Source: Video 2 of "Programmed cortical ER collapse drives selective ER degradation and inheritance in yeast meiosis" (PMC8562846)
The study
The authors film the endoplasmic reticulum (ER) in diploid budding yeast (Saccharomyces cerevisiae, SK1 strain) going through meiosis and spore formation, and test what controls its organisation and its passage to the gametes (spores). Yeast ER is normally found around the nucleus (perinuclear) and under the plasma membrane (cortical).

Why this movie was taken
It is part of the basic description of wild-type cells. One untreated cell in sporulation medium at 30 °C, in a single two-colour panel. Green: GFP-HDEL, a marker of the ER lumen. Magenta: mKate-Spo20(51-91), a marker of the prospore membrane, the new gamete plasma membrane built inside the mother cell; the probe can also label the mother cell's plasma membrane. Nuclei and chromatin have no marker of their own. Wide-field epifluorescence, one frame every 10 min for 14 h (printed clock 00:00 to 14:00 h:min), played at 5 frames per second. Scale bar 2 µm.

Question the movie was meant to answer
How does the arrangement of the ER change, if at all, during meiosis, and how does its timing and position relate to prospore membrane formation?

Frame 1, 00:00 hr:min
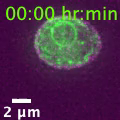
This diploid yeast cell has been starved into meiosis, in which one nucleus divides twice and the products are packaged into spores inside the mother cell. Its ER is one continuous lumen: the nuclear envelope is joined by tubules and sheets to cortical ER, which in vegetative yeast is held against the plasma membrane by tethering proteins such as tricalbins, Ist2 and the VAP homologues. From other work, prospore membranes begin at the spindle pole bodies during meiosis II and grow around the four nuclear lobes, so only what ends up inside them is inherited. The movie asks whether the ER reorganises during this programme, and when and where it does so relative to those membranes.

At the start the cell has not divided its nucleus. GFP-HDEL outlines a single round nuclear envelope, about 2.5 µm across and lying close to one side of the cell, while other ER forms patches and short stretches along the cortex, the ordinary two-domain layout. The Spo20 probe, which binds acidic lipids, marks only the mother's plasma membrane, and no prospore membrane is present. The cell is therefore before the meiotic divisions, probably in premeiotic S phase or prophase I; without a chromatin marker the stage cannot be fixed. The darker area beside the nucleus is probably vacuole.

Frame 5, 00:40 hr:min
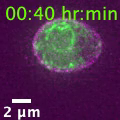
The cell stays before the meiotic divisions, with its two ER domains still in place. GFP-HDEL outlines one undivided nuclear envelope throughout, and the Spo20 probe marks only the mother's plasma membrane, so any ER change so far precedes prospore membrane formation.

What does vary is the nuclear envelope's shape: it goes from round to oval and slightly angular, then rounder again, and its brightest stretches sit in different places each time. These are fluctuations with no lasting direction. If the cell is in prophase I, they could reflect telomere-led movements: in other work, actin cables pull on telomeres through Mps3, Ndj1 and Csm4 and deform the nucleus within seconds, far faster than 10 min sampling can follow. Nuclear rotation or ER sheets resting against the envelope would also fit.

Cortical ER patches also rearrange, as ordinary ER dynamics would produce. They are not being lost: just inside the plasma membrane the lumen marker stays at about 0.9–1.0 times the cell's mean from 00:00 to 00:40. The cortex is still tethered while individual patches come and go.

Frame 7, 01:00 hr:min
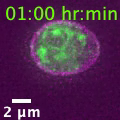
The cell gathers ER into a few dense masses and thins its cortical domain at the same time, although its nucleus is not visibly divided and no prospore membrane has formed. At 00:50 GFP-HDEL still outlines a clear nuclear envelope, with a strand that runs from it around a dark, round compartment, perhaps vacuole. By 01:00 the envelope is fainter, and lumen marker is concentrated in about four clumps, some against the envelope and others well inside the cortex. Lumen marker just inside the plasma membrane falls from about 0.9 to 0.7 times the cell's mean in that one interval.

The clumps probably contain ER drawn together from tubules and sheets, perhaps bundles cut across by the focal plane, and the fall at the cortex suggests that some of it came from there. Looser cortical tethering could contribute, but this movie does not show tethers. The Spo20 probe still draws the mother's plasma membrane as a sharp, equally bright line, so a large focus change is unlikely, though a smaller one could blur the nuclear envelope. Enough patches remain that this is thinning rather than complete detachment, and it comes before prospore membrane formation.

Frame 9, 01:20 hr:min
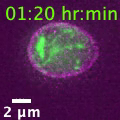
The cell now concentrates much of its visible ER into one thick bundle, which probably grew from the clump beside the nucleus and pulled in or fused with neighbouring ER. At 01:10 GFP-HDEL fills a dense bar along the outer side of the nucleus, and at 01:20 the bar is still there, about 2.5 µm long and set inward from the plasma membrane. The other clumps have moved or dispersed, and a thin strand runs through the cytoplasm toward the narrow end, so the ER is bundling unevenly rather than condensing everywhere.

Persistence over 20 min makes focus drift a weaker explanation for this bundle. It could be stacked sheets or bundled tubules, perhaps gathered along actin; a cortical sheet above or below the focal plane would also look inset. The nuclear envelope is angular at 01:10 and hard to trace at 01:20, but division is not evident. The Spo20 probe shows no prospore membrane, only a speck too small to interpret.

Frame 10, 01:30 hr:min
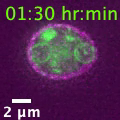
The cell has most likely carried its nucleus through anaphase I, because GFP-HDEL now outlines two rings, each about 2 µm across, at opposite ends where one nucleus was traced before. In budding yeast the nuclear envelope stays intact while an internal spindle elongates and pulls homologous chromosomes apart, so the rings are probably lobes still joined by a thin neck. The haze between them could hide that neck but does not show it; ER wrapped around vacuoles is a less likely source of the rings.

The thick ER bundle is gone as a bar, and a compact mass lies between one lobe and the cortex, probably the same ER moved or seen end-on. ER gathering therefore began before the two lobes were visible and persists with them. The strand at 01:20 may have been part of the elongating nucleus rather than separate ER. No prospore membrane is visible, which fits a cell not yet well into meiosis II.

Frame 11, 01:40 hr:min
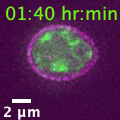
The cell keeps redistributing its ER among a few dense masses set inward from the plasma membrane, which probably means bundles are being moved or remodelled rather than settling at one site. The mass near one nuclear lobe has shrunk. A mass about 1.5 µm wide now lies on the opposite flank, where there was only a small patch, and branched ER lies against the lobe at the narrow end. With one focal plane, transport of the same ER cannot be told from new gathering or from ER entering focus.

GFP-HDEL still partly outlines the narrow-end lobe, but the other ring can no longer be traced, so anaphase I remains likely but unconfirmed. The smooth area between them could be vacuole or an out-of-focus nuclear lobe.

Faint Spo20 specks appear inside the cell. They could be vesicles or the first prospore membrane precursors, but they are near noise level and form no cup or ring.

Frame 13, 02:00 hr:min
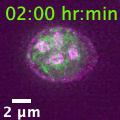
The cell is now in meiosis II and has begun building its four gamete plasma membranes. At 01:50 the Spo20 probe marks four compact foci in two pairs about 1.5 µm apart, one pair flanking the narrow-end nuclear envelope. That placement fits the two spindle pole bodies of each meiosis II spindle, where vesicles fuse into prospore membranes, and strengthens the reading of anaphase I. The 01:40 specks may have been early precursors. By 02:00 the foci have expanded into rings or caps 1–1.5 µm across, too small to enclose nuclear lobes; anaphase II cannot be judged.

The dense ER masses persist at 01:50, then give way by 02:00 to fainter ER between and beside the membranes, plus a strand near the cortex. ER bundling therefore preceded visible prospore membranes by about 50 min, and its dispersal accompanies their growth.

The mother's plasma membrane dims as the new membranes brighten. Probe or its acidic lipid ligands are probably being redistributed to prospore membranes, because in another movie of this study the sporulating cell loses its surface signal while an undivided neighbour keeps its own. Some defocus may add to this, and full cortical detachment is not established.

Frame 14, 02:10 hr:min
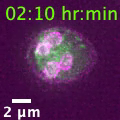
The four prospore membranes are expanding quickly, from compact caps to outlines about 1.5–2 µm across, probably as post-Golgi vesicles keep fusing with them. The partners within each pair now touch or overlap in projection, while the two pairs have moved apart. Spindle elongation and crowding could both contribute.

The ER is now concentrated between the pairs and beside the membranes, rather than simply dispersing. The strand near the cortex is no longer distinct, and only a few small patches remain toward the narrow end, so ER is probably being withdrawn from the cortex into the cell's interior. In this study's wild-type cell with labelled chromatin, the same step, with bundles giving way to ER massed between the nuclei, takes about 20 min as two chromatin masses become four. This cell is therefore probably in anaphase II, though it has no chromatin marker to prove it. The mother's plasma membrane is too faint here to measure what remains beneath it.

GFP-HDEL overlaps the Spo20 probe around one dark-centred membrane, perhaps because nuclear envelope or other ER lines it. Wide-field blur prevents a firm inside–outside call, and much of the ER still lies between the membranes.

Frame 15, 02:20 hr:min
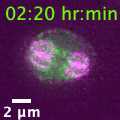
The cell has enlarged its prospore membranes and packed them into two abutting pairs, each about 2.5 by 3 µm and near opposite ends of the cell. The strongest Spo20 signal runs as a bar across each pair, probably where the two neighbours press together and their membranes add up in projection. The jump in position suggests spindle elongation and crowding, perhaps with cell rotation. At 10 min sampling, membranes cannot be followed individually, so today's neighbours need not be the two ends of one meiosis II spindle.

Most distinct GFP-HDEL signal now fills the gap between the pairs and the cytoplasm beside them, outside the membranes. Weaker signal overlaps the Spo20 outlines, which fits nuclear envelope entering the growing membranes, though blur still prevents a firm call. Part of the mother's plasma membrane is traceable again and has only small ER patches beneath it, so cortical withdrawal is now better supported. The smooth region excluding both markers is probably vacuole, left outside.

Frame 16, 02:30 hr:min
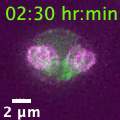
The cell is drawing the ER left outside its prospore membranes into a denser mass, while the membranes rearrange around it. At 02:20 GFP-HDEL filled most of the gap between the two pairs. Now it forms a bright wedge that starts between them and widens toward one flank, while the smooth, probably vacuolar region reaches further down the gap. The ER may be consolidating by itself, or growing membranes and vacuole may be squeezing it into the remaining cytoplasm. Little distinct ER lies under the traceable arc of mother's plasma membrane, in line with cortical withdrawal.

The strong Spo20 bars have gone. Each pair now looks like a brighter rounded outline about 2.3 µm across, partly overlapping a fainter one toward the cell centre, so the partners have probably turned to lie at different depths. This supports reading the bars as contact seen edge-on. Rounding could accompany membrane closure at the end of meiosis II, but closure is not resolved. Weak GFP-HDEL overlaps the membranes, so some ER may be inside.

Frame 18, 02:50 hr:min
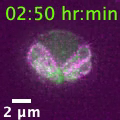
The cell is extending its prospore membranes into elongated sacs. By 02:50 the two pairs form a V about 4 µm along each arm, converging on the flank that holds the residual ER. Spo20 signal resolves a shared wall between two sacs in one pair, so neighbouring membranes are pressed together there. In other work, these membranes pass through a tubular stage before closing, their open rims held by the leading-edge complex. The mouths therefore probably face the convergence, making closure at 02:30 unlikely; that rounding was probably a different view of shorter sacs.

The ER outside broadens along the flank at 02:40, then shrinks to a plug under 1 µm wide between the sac ends. GFP-HDEL also lies within the sac outlines, strongest toward those ends, which makes some inheritance likely. The plug could be compacted, partly drawn inside, or moving out of focus; in other work, nuclear envelope discarded in meiosis II also collects there. The better-resolved mother membrane beside the probable vacuole still shows no distinct cortical ER patches.

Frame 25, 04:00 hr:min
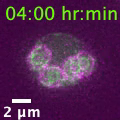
The cell has very probably closed its prospore membranes, completing the cytokinesis that ends meiosis II. The sacs stay elongated through 03:10, then by 03:20 are four rounded compartments, about 2–2.5 µm across, that persist to 04:00. In other work, APC/C-Ama1 activity promotes removal of the leading-edge complex, freeing the open rim to seal; sealing itself is not resolved here. The abrupt, lasting change supports open sacs before 03:10.

Before rounding, GFP-HDEL runs as streaks along the sac interiors at 03:00–03:10, with the plug still between their mouths. Afterwards it occupies all four compartments and the compact plug is gone, leaving only weak signal between and beside them. Inheritance of ER is now well supported, but whether the plug entered, dispersed or left focus is unknown. By 04:00 some gametes show partial inner rings, probably nuclear envelope, and signal near their edge that could be new cortical ER. The probable vacuole remains outside, still intact.

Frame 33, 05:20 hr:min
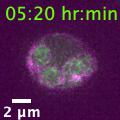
The four gametes keep their inherited ER while part of the Spo20 probe leaves their outlines, probably because the sealed prospore membranes are maturing. Through 04:30 the probe surrounds each compartment. From 04:40 a focus about 1 µm wide brightens beside the narrow-end pair and persists, and by 05:10–05:20 much of the signal lies between the gametes and the mother's edge, although fainter rings remain around them.

The mother's own plasma membrane is labelled again. Beside the probable vacuole, away from any gamete, its Spo20 signal roughly doubles between 04:40 and 05:10, even though the cell's total probe is falling. In other work, closure separates the inner membrane, which becomes the gamete plasma membrane, from an outer membrane that lyses during spore wall deposition (PMC10890087). Loss of that outer membrane could release probe into the mother's cytoplasm to rebind her surface, and the focus could be membrane remnants. A redistribution of acidic lipids would also fit; bleaching cannot make a membrane brighter.

GFP-HDEL stays inside all four. Around 04:40 one gamete shows an inner ring, probably nuclear envelope, and fainter signal near its edge, which strengthens the case for a rebuilt two-domain layout, though blur obscures it by 05:20. The probable vacuole still has not visibly lysed.

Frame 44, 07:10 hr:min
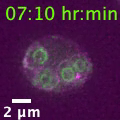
The four gametes now each show an inherited ER organised around a nucleus, re-establishing the perinuclear domain. GFP-HDEL sharpens into rings about 1.2–1.5 µm across, first in one gamete at 05:40, its neighbours following, and in the dimmest at the narrow end by 06:50–07:10. These are very probably haploid nuclear envelopes. Lumen marker may be clearing from the surrounding cytoplasm, although better focus could explain some of the staggered sharpening.

Pale outlines carrying both markers surround the rings by 06:50–07:10. They fit gamete plasma membrane, still carrying some Spo20 probe, with cortical ER beneath, which supports the two-domain layout, though wide-field blur or spore wall autofluorescence could contribute.

Probe between the gametes fades, and its focus shrinks to about 0.5 µm, consistent with membrane remnants compacting or being degraded. The mother's plasma membrane keeps its renewed label until about 06:40, then fades with the rest of the probe. The probable vacuole's edge is less distinct, but lysis is not demonstrated.

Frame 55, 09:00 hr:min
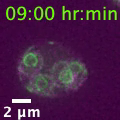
The four gametes hold a steady ER layout, so the interval looks like spore maturation rather than another reorganisation. GFP-HDEL keeps marking one nuclear envelope per gamete, about 1.3–1.5 µm across, and the narrow-end one becomes clearer by 08:40–09:00. Pale outlines carrying both markers persist around them, with brighter GFP-HDEL patches along one gamete's outer edge. That supports retained cortical ER, although spore wall autofluorescence remains possible. Some nuclei lie toward one side of their outlines.

The Spo20 focus dims from about 08:00 and is hardest to see at 08:10–08:30, but it reappears beside the narrow-end nuclei by 08:40–08:50. Return at almost the same site suggests that it drifted out of focus rather than being degraded. Meanwhile probe across the whole cell keeps falling, through turnover, bleaching or both.

A small patch with both signals stays at the mother's edge beside the probable vacuole. It could be ER left behind at the cortex or autofluorescent material. In other work, the mother's vacuole lyses late in sporulation and destroys what was not packaged; the mother's outline barely changes here, and lysis remains undemonstrated.

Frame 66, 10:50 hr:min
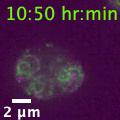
The four gametes keep their inherited two-domain ER layout, with no sign of a further large-scale reorganisation. GFP-HDEL still marks one nuclear envelope in each, although the rings look patchier by 10:50, when bleaching or defocus could contribute. In the gamete at the broad end, the nucleus drifts about 0.5 µm to the side of its enclosing outline, which resolves as a separate arc from about 09:10. This strengthens the reading of a cell boundary around an eccentric nucleus, but does not prove that cortical ER lines it.

The Spo20 focus beside the narrow-end nuclei stands out in every frame from 09:10, while most other probe has faded, so it marks a small, long-lived structure. A second focus near the mother's edge, beside the broad-end gamete, is clearest from about 10:00. They could be membrane remnants or probe taken into gamete vacuoles; their persistence argues against rapid clearance of everything outside the gametes only if they lie outside, which one focal plane cannot show.

Small dual-signal patches remain outside the resolved gamete outline, and the mother's boundary barely changes, so complete destruction of the excluded contents is not evident; vacuolar lysis remains unresolved.

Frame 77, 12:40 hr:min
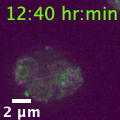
The four gametes appear to be in slow maturation, and the movie shows no new large-scale ER movement. GFP-HDEL keeps a ring around the eccentric nucleus of the broad-end gamete up to 12:40, while rings in the other three become granular or hard to trace, mainly from 12:00. Their nuclear envelopes are probably still intact: the outlines blur as well, so defocus, bleaching and a thickening, light-scattering spore wall could all explain the loss. ER fragmentation would also fit but is not shown.

The Spo20 focus at the narrow end persists within the outermost gamete's projected outline, in keeping with vacuolar uptake, or with a remnant above or below it. A compact GFP-HDEL focus also persists at the mother's edge beside another gamete, possibly excluded ER.

The patch beside the probable vacuole moves inward by about 0.3 µm, but much of the cell shifts the same way, so this does not show collapse. Vacuolar lysis remains undemonstrated.

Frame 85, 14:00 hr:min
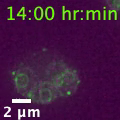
The gametes have kept intact nuclear envelopes, which argues against the ER fragmentation left open at 12:40. GFP-HDEL stays in a clean ring in the broad-end gamete, returns as a ring in the outermost narrow-end gamete by 13:20–13:30, and becomes clear in the gamete between them by 13:30–14:00. The fourth gamete's envelope remains hard to trace.

Between 12:50 and 13:10 the broad-end gamete and its nucleus move together by about 0.7 µm relative to the mother's patch beside the probable vacuole, compact GFP-HDEL foci become distinct around the edge, and the Spo20 focus fades. Such simultaneous changes suggest gametes turning or a new focal plane rather than separate ER events. The foci could be cortical ER or excluded remnants.

Vacuolar lysis remains undemonstrated. Overall, the ER gathered before prospore membranes appeared, part of it entered them, and a perinuclear domain, probably with cortical ER, was then re-established in the gametes.

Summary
The starved diploid yeast cell reorganises one continuous ER while it divides its nucleus twice and builds four gametes inside itself. From 00:00 to 00:50 the ER is perinuclear and cortical. It gathers into dense masses from about 01:00, as the cortex thins, forming a thick bundle by 01:10–01:20, and two nuclear lobes are likely at 01:30 (anaphase I). Four prospore membrane foci appear at 01:50 and expand. By 02:20–02:30 the clearest ER lies between the membrane pairs, with little beneath the mother's plasma membrane. The membranes elongate into sacs with ER inside and a plug near their mouths, then round up by 03:20, very probably having closed. All four compartments contain ER, so the gametes inherit some of it directly. Around 04:50–05:10 Spo20 probe partly leaves the gametes and relabels the mother's plasma membrane, probably as outer prospore membranes break down. From 05:40 to 07:10 GFP-HDEL sharpens into four perinuclear rings, with probable cortical ER around them. This layout then persists, although one envelope is hard to trace at 14:00.

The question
The ER changes strongly, apparently in two steps. It bundles about 50 min before prospore membranes are visible (01:00 versus 01:50), while marker just inside the plasma membrane falls from about 0.9 to 0.7 times the cell's mean. In a companion cell held before anaphase I by Cdc20 depletion, ER cables form around one chromatin mass, so bundling needs no nuclear division. During membrane growth in meiosis II the ER then largely leaves the cortex and gathers between and beside the membranes (02:00–02:30). A companion cell with labelled chromatin does this as two chromatin masses become four, so the step probably falls in anaphase II; this cell cannot show it directly. Part enters the sacs (02:50–03:20): signal within their projected outlines rises from about half to three quarters between 02:20 and 03:40, partly because the outlines grow. Gametes rebuild a perinuclear domain (07:10). One focal plane and blur limit claims of complete detachment and of inside versus outside, and one cell cannot show cause.

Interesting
1. ER plug at the sac mouths (02:40–03:10), gone when the gametes round. Other work finds discarded nuclear envelope just outside the membrane lips (PMC6711709), so the plug may be excluded, then dispersed or degraded. Its presence is fairly sure, its fate unknown. Photoconverting the plug, with z-stacks, a nucleoporin marker and autophagy mutants, would follow it.

2. Return of Spo20 probe to the mother's plasma membrane (04:50–05:10), about 90 min after rounding. It may date outer-membrane breakdown. The brightening is clear, its cause a guess. Wall-assembly mutants and an integral outer-membrane marker would test this. The staggered nuclear rings that follow are probably a focus effect, because the companion cell shows its four together.

3. No abrupt collapse of the probable vacuole region or mother outline by 14:00; outlined area falls by at most about 15% after 05:20. Lysis may be late, or occur without visible collapse. Confidence is low, because the vacuole is unlabelled. Vacuolar membrane and lumen markers, with protease mutants, would date lysis against loss of excluded ER.

